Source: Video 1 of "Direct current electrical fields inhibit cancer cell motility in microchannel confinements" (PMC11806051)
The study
The authors built a chip in which two reservoirs are joined by an array of parallel microchannels, 3 to 11 µm wide and 11 µm high, coated with collagen I. MDA-MB-231 human breast cancer cells are seeded in the reservoir on one side (the cathode side) and filmed, with or without a direct current electrical field along the channels.

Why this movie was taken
It is one of two example movies of cells at channels of different width. The caption gives no details; from the order of citation it is probably the wide, 11 µm channel, but this is not certain. Whether a field is on is not stated; the text suggests not. Transmitted-light phase contrast, 10x objective, no fluorescent marker. The channels run horizontally between the two reservoirs. The clock runs from 00:00:00 to 24:00:00 over 145 frames, so about 10 min apart. Scale bar 100 µm.

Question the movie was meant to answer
How do the cells behave at and inside channels of this width over one day?

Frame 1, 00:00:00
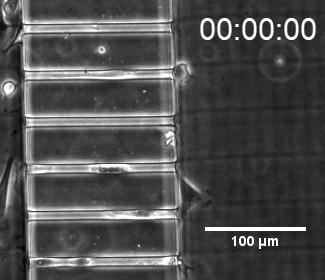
MDA-MB-231 cells are highly invasive, mesenchymal-like breast cancer cells that migrate mostly as individuals. On collagen I they typically grip through integrins, push the front forward by actin polymerisation and retract the rear by actomyosin contraction. Here collagen-coated channels about 150 µm long join two reservoirs, standing in for the tight tracks cells follow through tissue. The channels measure roughly 9–10 µm across, which fits the wide design. At that width a cell must elongate to enter, but its nucleus, the stiffest part, probably needs only modest deformation. The movie therefore tests whether cells enter, persist in one direction, turn back or exit when space is not strongly limiting.

Migration is already under way at time zero. Cells crowd the reservoir on the entrance side, probably the seeded side, some stretched along the channel entrances and others rounded, either weakly attached or entering division. Inside, one cell in the fourth channel from the top forms a compact plug about 30 µm long, others lie drawn out along the second and fifth, and the sixth already holds at least two bodies, while the first and third look empty. A spread, triangular cell holds the wall of the sparse far reservoir, with a smaller rounded one at the second channel's mouth, so some cells have probably crossed already. A single frame cannot show which way any of them is moving.

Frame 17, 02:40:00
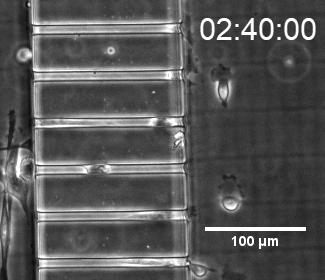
Confined cells advance along one axis but already waver, probably because side walls leave actin protrusion only two directions and either end can become the front. A cell enters the top channel from the seeded side by 00:50, travels at roughly 1.5 µm/min, and at 02:40 only its trailing end remains at the exit. Another crosses most of the third channel by 01:10 at about 2 µm/min, slips back about 25 µm, then returns and stalls near the exit.

Leaving restores lateral freedom. The cell at the second mouth is separate from the one inside, since each shows its own body: it fans out a broad lamella, releases its rear by 02:10, then rounds up and turns alongside the wall. The cell behind it in the channel backs about 30 µm by 01:10, stretches out, and reaches the mouth by 02:40. The earlier far-reservoir cell also lets go, rounds, elongates and changes heading, so direction is no steadier outside.

Confinement does not guarantee transit. The fifth-channel cell backs up about 20 µm before advancing, while the fourth-channel cell shortens and drifts slowly backward, perhaps having lost a stable front; division or damage remain possible.

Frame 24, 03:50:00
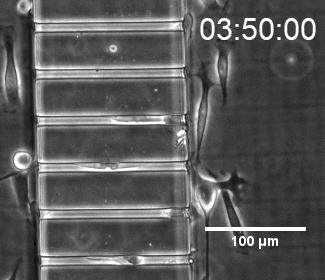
Movement along the channel proves reversible even after the cell body has left it. A spindle lying outside the sixth mouth at 02:50 draws back in, leaving only splayed protrusions outside at 03:10 and nothing by 03:20; at 03:50 a compact body lies roughly 55 µm inside. The cell has probably rebuilt a protrusive front facing the seeded side, although two bodies are briefly visible there at 03:30, so it may have joined a resident. Contact with cells arriving outside, a form of contact inhibition, could have triggered this, but spontaneous repolarisation is equally possible.

In the third channel a second cell advances behind the stalled leader at about 1 µm/min until it lies close behind it, while the leader backs about 15 µm, recovers and edges into the mouth; the fifth-channel cell also waits at its exit. The fourth-channel cell respreads from about 25 to 50 µm, making lethal damage less likely; no division is evident.

In the far reservoir, neighbours meet, separate and stretch into spindles, some dragging long, still-attached tails. A spread cell beside the entrances rounds within about 10 minutes, entering mitosis or detaching.

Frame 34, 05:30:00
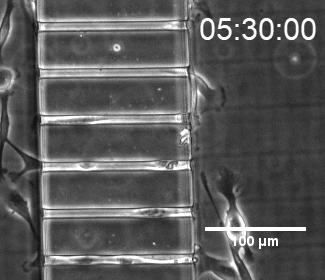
Confined cells now travel in both directions, so the channel supplies an axis but not a direction. In the top channel, a cell enters from the far reservoir, runs back about 100 µm between 04:10 and 05:00 at roughly 2 µm/min, and has left on the seeded side by 05:10. In the third, the follower that had closed on the leader at the exit reverses after about 04:30 and backs roughly 60 µm toward the entrance, probably by rebuilding its front at the old rear; contact with the leader could have prompted it. Opposing traffic argues against a strong shared directional cue, though it cannot prove the field is off.

The stalled fourth-channel cell advances about 60 µm, then slows near the exit, so its earlier loss of drive was temporary; a second cell follows it in. The fifth backs up about 35 µm, then partly recovers. At least two cells share the sixth, their individual paths unclear.

Outside, a branched cell frees its wall-attached tail by 05:00, and its body shifts about 35 µm within the next 10 minutes, suggesting recoil of contractile tension after adhesion release.

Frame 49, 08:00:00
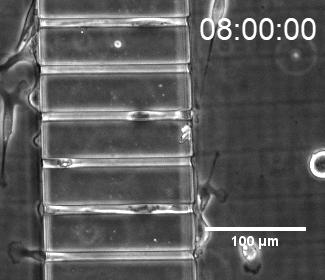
The channels keep acting as two-way tracks, because a confined cell can exchange front and rear without having to turn. In the fourth channel, the leading cell, recognisable by a refractile, vacuole-like inclusion, stalls near the exit until about 06:30, then retreats roughly 100 µm at about 1.2 µm/min. Its follower had already drawn back, so the way was open; whether contact between them triggered the reversal is unknown. In the top channel, one cell enters from the far mouth and runs back toward the seeded side at about 2 µm/min, and another appears near the far mouth.

Forward traffic also continues. Three cells pass through the sixth channel in file, the last covering about 90 µm at roughly 1.3–1.5 µm/min, and all have left by 08:00, so sharing a channel does not by itself stop transit. The third-channel cell leaves on the seeded side by about 06:10; a cell, perhaps the same one, later enters and covers about 50 µm between 07:40 and 08:00. The fifth-channel cell only shuttles by about 30 µm.

In the far reservoir, a branched cell probably migrates away from the wall, then rounds by 07:10 with protrusions still attached. It looks fully rounded by 07:40 and remains so, suggesting mitotic entry, though no division is visible.

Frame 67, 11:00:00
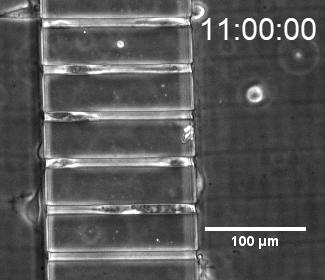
Crossing and stalling now look like separate steps: cells run quickly inside, then often halt at the far mouth, where they must rebuild adhesions on an open surface. In the second channel a cell enters by 08:30, reaches roughly 2.3 µm/min and slows to a stop near the exit from about 10:00; a second follows by 10:30. The first-channel cell also pauses at its exit.

A stalled leader probably blocks traffic. In the fifth channel a follower advances until it meets the halted cell around 10:00, then both stay nearly end to end.

Return traffic continues. The third-channel cell reaches the exit by 08:40, then runs back, stretches, and shifts its body about 55 µm within 10 minutes by 10:20, as if a long rear had let go. In the fourth, a cell from the far reservoir closes on the resident near the entrance by 10:40; the cell near the far exit at 11:00 is probably a new entrant, because its front fills the mouth while the first is still beside the resident. The sixth-channel cell merely probes and withdraws.

The rounded far-reservoir cell shows two adjoining bright lobes from 08:30, and at least one has respread by 09:20, consistent with division, although the image edge cuts them off.

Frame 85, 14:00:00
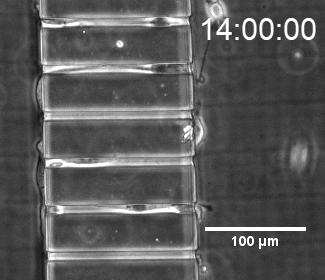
Halting at the exit now looks optional rather than a fixed step. The third-channel cell runs at about 2 µm/min, fans a lamella into the far reservoir by 12:30 and clears the mouth by 13:00. It then turns along the wall as a spindle, its rear still tethered by a lengthening tail, and rounds by 14:00 as adhesion at the back probably resists retraction.

Crowded channels slow cells and often send one back. The second-channel follower pauses mid-channel for over an hour, then gains about 50 µm from 12:50 and packs against the stalled leader. In the first channel a cell leaves the exit and runs back about 80 µm at 2 µm/min from 11:50, while a neighbour stays. In the fourth, the cell near the exit runs back roughly 95 µm by 12:30 until it meets the vacuole-bearing cell; they pack together without passing, then one stretches away again. In the fifth, tightly packed bodies separate at 13:00–13:10: one retreats onto the seeded side by about 14:00, one holds position, and one at the exit extends a protrusion outside without yet emerging.

A far-reservoir cell slides along the wall past the fourth mouth without entering. A round cell there shifts and blurs by 14:00, suggesting weak attachment, so rounding alone is poor evidence of mitosis.

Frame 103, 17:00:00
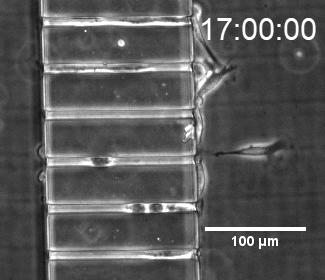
Cells may now be dividing without leaving the channels, which would explain some stalls as mitosis rather than failed migration. The fifth-channel cell holds position from 14:30 as a compact body, lengthens by 16:30 and becomes two bodies about 17 µm apart by 17:00. In the first channel a compact body present from 14:40 becomes two, about 16 µm apart, at 15:30, before the bodies stretch out again. No second cell visibly approaches from behind in the fifth, favouring division along the channel axis, as other work found for these cells elongated in 3D collagen (PMC4872764); without a chromatin marker close packing remains possible.

Transit continues. The fifth channel's exit cell emerges as a rounded cell by 14:20. A third-channel cell sustains about 3 µm/min and has left by 16:00; the sixth-channel cell crosses more slowly and pauses near the exit. The second-channel leader probably emerges around 16:00 after its six-hour stall, yet its follower drifts back about 40 µm instead of advancing, so blockage was not its only brake. In the fourth, one cell separates from the pair, waits near the exit, then retreats about 60 µm, while the vacuole-bearing cell has left the entrance by 14:40, probably onto the seeded side.

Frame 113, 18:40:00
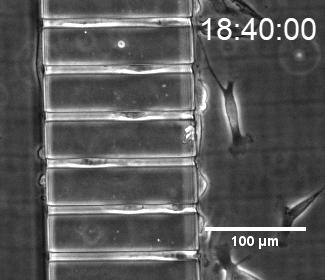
Confined cells keep repolarising, while the far reservoir now feeds cells back in. The empty third channel receives a cell from that side: its front appears at the mouth by 17:20, covers about 65 µm at roughly 3 µm/min between 17:30 and 17:50, then stalls mid-channel. In the second channel, the rear cell shortens at the entrance and leaves by 18:40, probably onto the seeded side.

The paired bodies in the fifth channel separate from about 19 to 40 µm and elongate, as respreading daughters would. This favours division, though a third dark body beside them at 17:00 keeps it uncertain.

Outside, a cell fans out a broad lamella and advances near 0.7 µm/min, its rear drawn into a roughly 50 µm tail still anchored at the wall. A spindle cell instead rounds by 17:20 and shifts over 50 µm, then moves again, suggesting adhesion loss with recoil or drift rather than mitosis.

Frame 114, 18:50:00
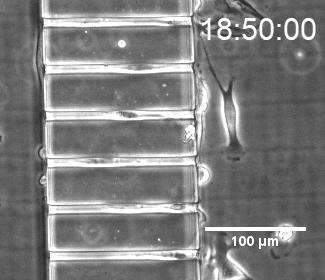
Outside the channels, adhesion release now moves cells faster than crawling does. The far-reservoir spindle, whose rear stretched at least 45 µm to the image edge, has lost that process within 10 minutes and become a bright round body about 17 µm across. A dark, curved edge persists just beyond it on the former front side. Most likely its rear adhesions gave way and actomyosin tension pulled the rear into the body while part of the front stayed attached; mitotic rounding or replacement by another cell cannot be excluded.

A wall cell between the fourth and fifth mouths also rounds, moving about 10 µm toward the fourth. Mitotic entry and loss of grip both fit. The whole image brightens in this frame, so stronger halos are not evidence of rounding here, but the changes of outline are.

The wall-tethered spindle instead keeps its tail while its lamella widens and advances about 5 µm, so protrusion can proceed before the rear releases. Inside, the third-channel cell shifts only about 7 µm toward the seeded side, so its earlier sprint has not resumed.

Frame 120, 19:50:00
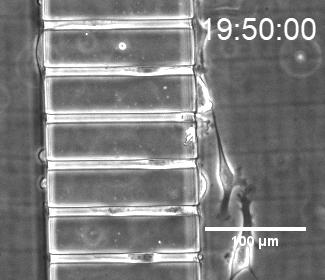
Confined cells again reverse without turning. The third-channel cell, which had entered from the far reservoir, leaves its mid-channel stall and runs about 20 µm back that way between 19:00 and 19:10. It then slows near the mouth, where ruffled protrusions, probably its own, reach outside by 19:50. The sixth-channel cell abruptly backs roughly 25–30 µm in the last 10 minutes, while the fourth-channel cell advances steadily at about 1 µm/min. The fifth-channel bodies are now nearly 60 µm apart, so they move independently.

Outside, the tailed spindle crawls about 65 µm behind its lamella. Its upper tail disappears by 19:20 without a clear jump of the body, suggesting gradual rear release under continued traction. Its front branches, then meets a protrusion extending from another cell; any contact response is not yet visible.

Of the two cells that rounded at 18:50, the wall cell flattens again as a single body. The far-reservoir one puts out processes at both ends by 19:10, then is round again at 19:20 at the image edge. Neither visibly divides, so unstable grip now looks likelier than mitosis, at least for the second.

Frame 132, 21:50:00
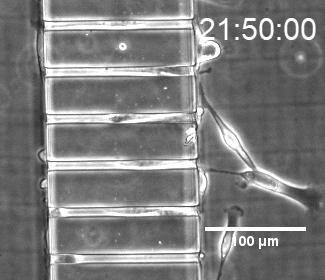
Contact between the two far-reservoir cells now ends in a change of heading, consistent with contact inhibition of locomotion. Their fronts meet by 20:10; the lower cell's body still draws up about 60 µm and rounds by 20:50, probably as actomyosin shortens it. New protrusions then form sideways, and by 21:50 it has stretched away behind the one leading from the wall. The spindle's lamella collapses to a thin process and its body backs about 40 µm. They still touch, so a shared pull or chance repolarisation remains possible.

Inside, the third-channel cell retreats roughly 100 µm by 20:50 as the ruffles outside vanish, supporting their being its own, then turns back toward the exit after 21:10. The sixth-channel cell backs about 80 µm toward the seeded side, fairly steadily, except that its rear edge snaps in about 25 µm between 20:40 and 20:50, as if an adhesion let go. The fifth's rear body reaches the entrance while its partner stays nearer the exit. The second-channel cell extends a small lamella outside from 20:10, but its body remains inside, so probing alone does not secure exit.

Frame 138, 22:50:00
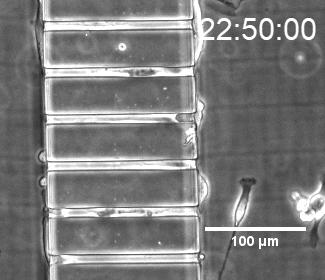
The two touching far-reservoir cells lose their hold on the wall and recoil together: between 22:00 and 22:10 both wall-attached tails vanish, the wall-side body jumps roughly 65 µm and its partner about 35–40 µm. Probably the rear adhesions failed and stored actomyosin tension pulled both bodies toward the leading lamella, part of which stays spread. They remain rounded and touching at 22:50. This weakens my contact-inhibition reading, because the pair never separated and probably pulled on each other.

The long-tailed spindle below advances only about 0.5 µm/min with its tail still attached.

Inside, the third-channel cell makes a similar but milder jump: its body holds mid-channel until 22:20, shifts about 40 µm by 22:30, and reaches the mouth by 22:50, suggesting rear release behind an anchored front. A second dark body lies close to it near the exit, so two cells probably share this end. The second-channel cell's outside lamella disappears by 22:10 and its body backs about 25 µm, so that probe failed. The sixth-channel cell stays just inside the entrance without leaving.

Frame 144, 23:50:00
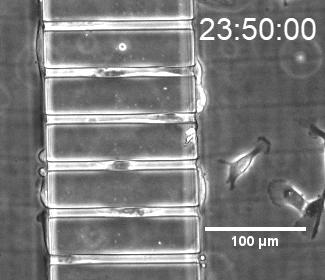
Tail release now frees the far-reservoir spindle to move. Its long tail largely retracts between 23:00 and 23:10 while its front splits in two. The body then advances about 35 µm by 23:40, at roughly 1.1 µm/min, about twice its tethered speed, suggesting that rear adhesion had been limiting it. It next fans a lamella sideways and stretches between opposing protrusions by 23:50, so forward movement slows, probably as rival fronts compete for actin and traction.

The recoiled partner respreads without dividing, opening a broad lamella away from its neighbour by 23:40. That placement fits contact inhibition again, though the cells still touch.

Inside, cells head both ways. The third-channel cell at the mouth slips out by about 23:30, probably joining the cell material swelling on the wall outside, while a second elongated cell stays behind near the exit. The fourth-channel cell backs about 55 µm from the exit and shortens into a compact mid-channel body; rear retraction or mitotic rounding could explain the shape. The second-channel cell backs about 35 µm, and the sixth-channel cell remains just inside its entrance.

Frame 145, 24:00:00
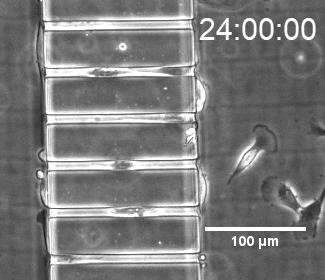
The far-reservoir spindle resolves its competing fronts in favour of one. The lamella facing away from the channel wall fans to roughly 30 µm across, while the two wall-side protrusions give way to one thin tail. The body follows about 10 µm, so the stall was brief. Probably actin assembly concentrates at the winning front while contraction draws in the losers.

The recoiled partner also advances about 7 µm behind its broad lamella, narrowing its link to the neighbour, which spreads on its own far side. Pulling apart fits contact inhibition, but they still touch.

Inside, the compact fourth-channel cell stays put without dividing, and the fifth and sixth barely move. A wall cell spanning the second mouth shortens by about 18 µm as dark cell material appears just inside, perhaps a re-entering process.

Across the day, cells crossed, stalled, reversed and re-entered: these channels guide the axis of movement, but not its direction.

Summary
MDA-MB-231 cells probably move here by actin-driven protrusion at the front, grip through adhesions to collagen, and actomyosin retraction of the rear. Channel walls limit them to one axis, and a cell can exchange front and rear without turning.

Early on, cells crossed from the seeded side at about 1.5–2 µm/min (00:20–02:40), some slipping back on the way. By 03:20 one had drawn back into a channel from outside its exit, and by 05:10 another had run the full way back. Three cells crossed the sixth channel in file by 08:00. From 08:00 to 14:00, runs alternated with long stalls, often near the far mouth, and cells packed end to end without visibly passing. At 15:30 in the first channel and 17:00 in the fifth, one compact body became two, probably by division. After 17:20 a cell from the far reservoir entered the empty third channel at about 3 µm/min.

Outside, cells fanned lamellae, dragged wall-anchored tails, rounded and recoiled, most strikingly at 22:00–22:10. By 24:00 several channels still held cells, while few remained along the seeded wall.

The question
The movie answers partly. Qualitatively it is clear: cells enter from both sides, elongate, move at roughly 1–3 µm/min with brief jumps of about 45–55 µm in 10 minutes, stall, reverse, exit and sometimes re-enter. Crossing is possible (00:50–02:40; exit 12:30–13:00) but not assured (retreats 02:50–03:50, 11:50–12:30, 19:50–20:50, 22:50–23:50). A strong shared directional cue therefore seems unlikely.

The companion movie, with channels about half as wide, gives a rough contrast: its cells form long plugs, enter only from the seeded side and creep forward at about 0.2–0.4 µm/min, and none runs the whole way back. Width may therefore favour speed and reversal, but that movie starts with an almost empty far side and too few cells to settle it.

The seeded side looks sparser and the far side more populated at 24:00 than at 00:00, which fits net transfer, but the strip is narrow and cells also leave the view. Entry and crossing rates were not counted, unlabelled cells in close contact are easily confused, and without a stated field condition the effect of a field cannot be judged.

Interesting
1. Rear adhesion may limit speed outside. The tailed spindle advanced at about 0.5 µm/min, then 1.1 µm/min after its tail retracted (23:00–23:10), and two tethered cells recoiled 35–65 µm at 22:00–22:10. I am moderately sure; a competing front or neighbour's pull could contribute. Test by laser-cutting tails, imaging paxillin, and inhibiting myosin II.

2. Cells may divide inside channels. One compact first-channel body became two at 15:30, and one in the fifth became two by 17:00, later almost 60 µm apart. This could let cells proliferate within tight tracks, with the walls aligning the division, as reported for other elongated cells in collagen-coated channels (PMC4872764). I am moderately sure, because other bodies lay nearby. Test with H2B-GFP and tubulin imaging.

3. Contact may promote reversal. A third-channel follower closed on a stalled leader and then backed away (03:50–06:00), and a fourth-channel cell met the resident, packed against it and later moved off (12:30–14:30). Yet lone cells also reversed, and a second-channel follower drifted back as its leader left. My confidence is low. Test by comparing reversal rates in singly and multiply occupied channels, with Rac activity reporters and individually labelled cells.

